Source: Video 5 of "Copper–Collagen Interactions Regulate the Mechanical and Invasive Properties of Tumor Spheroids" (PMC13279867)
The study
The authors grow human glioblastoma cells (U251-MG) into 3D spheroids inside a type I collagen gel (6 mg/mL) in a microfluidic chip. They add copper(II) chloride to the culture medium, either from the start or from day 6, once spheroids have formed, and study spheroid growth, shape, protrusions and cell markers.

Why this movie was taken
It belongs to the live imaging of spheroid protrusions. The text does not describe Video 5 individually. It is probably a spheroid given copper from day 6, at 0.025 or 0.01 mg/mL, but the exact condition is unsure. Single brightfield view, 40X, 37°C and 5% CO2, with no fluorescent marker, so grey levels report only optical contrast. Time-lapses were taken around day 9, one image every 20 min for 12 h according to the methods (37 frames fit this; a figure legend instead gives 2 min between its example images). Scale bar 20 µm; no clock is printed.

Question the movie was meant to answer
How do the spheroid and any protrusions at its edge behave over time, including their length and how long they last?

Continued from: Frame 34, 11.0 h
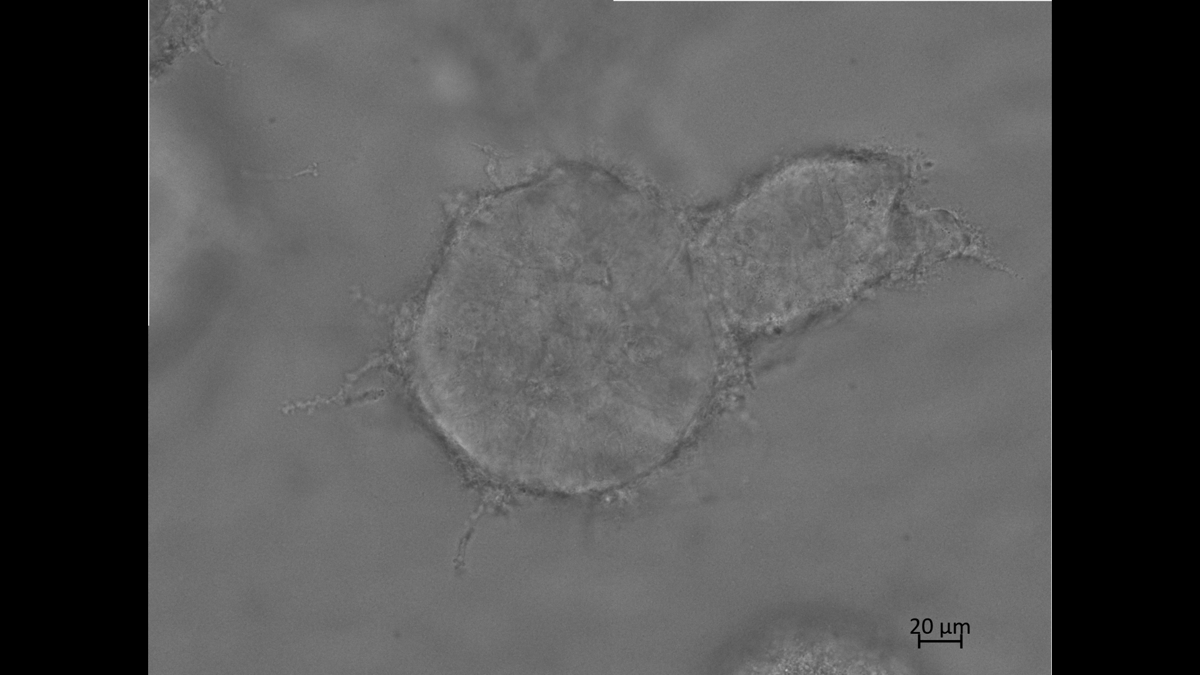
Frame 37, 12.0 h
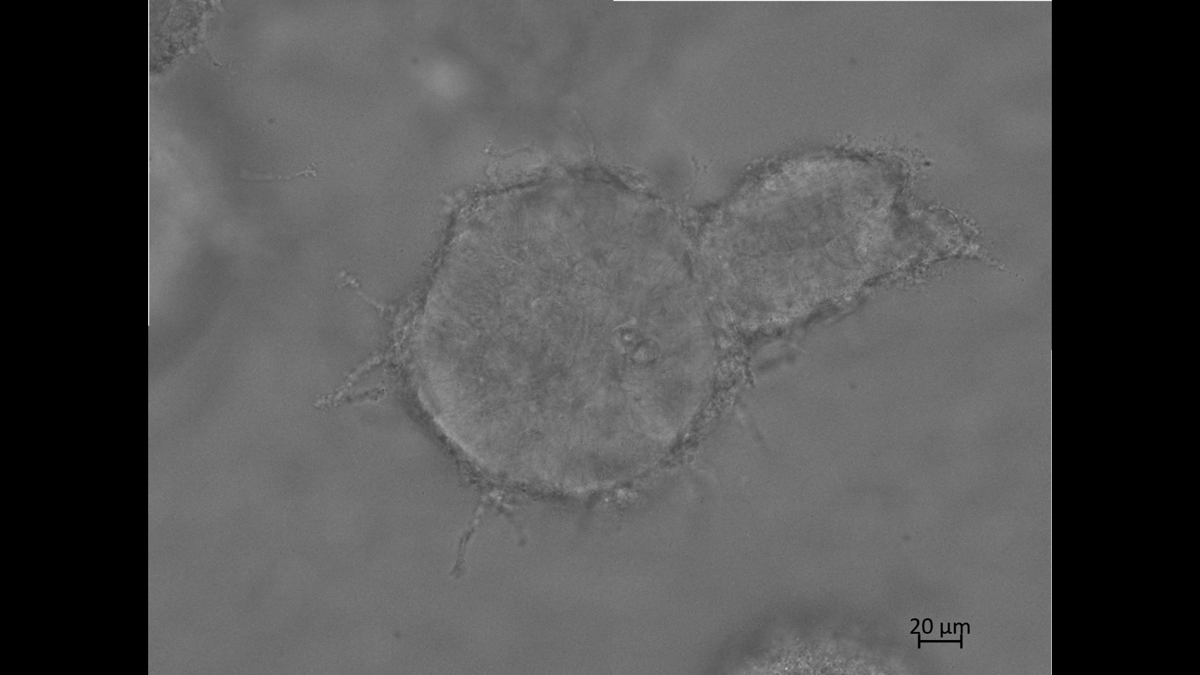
The rim cells finish withdrawing the beaded process opposite the lobe while starting new ones around much of the spheroid. Its tip loses another 15 µm or so, fast at first (about 0.5 µm/min) and then almost stopping at roughly 40 µm from its root, just beyond the blunt end of the older shaft. The material left between is thick and beaded, as expected if membrane gathered there during withdrawal. The shaft itself stays at about 20 µm, unmoved. Stopping beside it could mean that the shaft or the collagen it grips provides anchorage, but one focal plane cannot show contact.

Just above, the newer process lengthens from roughly 20 to 30 µm and forks. Processes of about 20-25 µm grow stepwise from the top rim and the body-lobe notch, and another appears beside the persistent one beneath the body. Their staggered growth favours local actin-driven extension, though focus may help reveal them. The lobe-tip process shortens slightly.

Inside the body, two rounded contours sharpen from 11.3 h, perhaps vacuoles or a rounding or dying cell. Body size stays near its starting value, so 12 h of protrusive probing produced no visible collective invasion.

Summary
Glioblastoma cells hold together as a cohesive spheroid, and its rim cells probe the surrounding collagen with processes that probably extend by actin assembly and are anchored by integrins; neither was labelled. The body stays near 135-145 µm across for 12 h, with no visible collective invasion, while processes extend and withdraw locally. Two near the lobe vanish by 1.3 h. Withdrawal dominates by 2.7 h. Extension resumes by 4.3 h, led by a process at the top of the body that grows from about 20 to 55 µm by 4.7 h, then falls to 20-25 µm by 6.0 h. The process beneath the body withdraws by 7.3 h, and a separate one about 50 µm along the rim replaces it. The cells of the terminal bud taper and send out a process by 7.7 h. Opposite the lobe, a beaded process grows beside and past an older shaft, from about 40 µm at 7.7 h to 70 µm by 9.3 h and 80-85 µm at 10.3 h, then falls to roughly 40 µm by 12.0 h. The older shaft does not take part: it slowly shortens from 45-55 µm to about 20 µm. Several new processes are growing at the end.

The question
The movie answers this partly. The spheroid keeps its size and cohesion while its processes turn over (0.0, 6.0 and 12.0 h). Most measure about 15-40 µm; the longest reach 55 µm (4.7 h) and 80-85 µm (10.3 h). Some last under an hour (two gone by 1.3 h), one about two and a half hours (3.3-6.0 h), others four to seven hours, and the old shaft all 12 h, shortening. Tips move at about 0.1-1.3 µm/min. Other cancer spheroids in collagen extend and retract long protrusions at about 0.4 µm/min on average (PMC10605924), within this range. A single focal plane makes lengths approximate and lifetimes uncertain, and the 20-minute interval misses faster events. Without an untreated spheroid or a confirmed dose, the movie cannot show what copper does.

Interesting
1. The beaded process and the old shaft meet repeatedly: a side branch overlaps the shaft at 5.0-5.3 h and is lost, then the process itself runs along it and past its end (7.7-10.3 h) and stops beside it after withdrawing (12.0 h). The shaft could guide its neighbour, or both could follow one collagen tract. Fairly sure that the neighbour, not the shaft, makes the long extension; unsure of contact. Test: sparse two-colour membrane labels, z-stacks, collagen reflection imaging, and laser cutting of the shaft.

2. The rounded terminal bud becomes a taper as a process emerges from its tip (1.3 versus 9.3 h), and the taper remains at 12.0 h as the process shortens. Its cells may be polarising into leaders or pulling on collagen. The shape change is fairly clear, the cause a guess. Test: membrane and nuclear labels, traction mapping and ROCK inhibition.

3. Rounded contours come and go inside the same part of the body (3.7, 6.0 and 9.7 h), and two, the larger about 12-14 µm, sharpen late (12.0 h). They could be vacuoles, or dividing or dying cells; focus may reveal them. Low confidence. Test: histone, caspase and lysosome reporters in z-stacks.

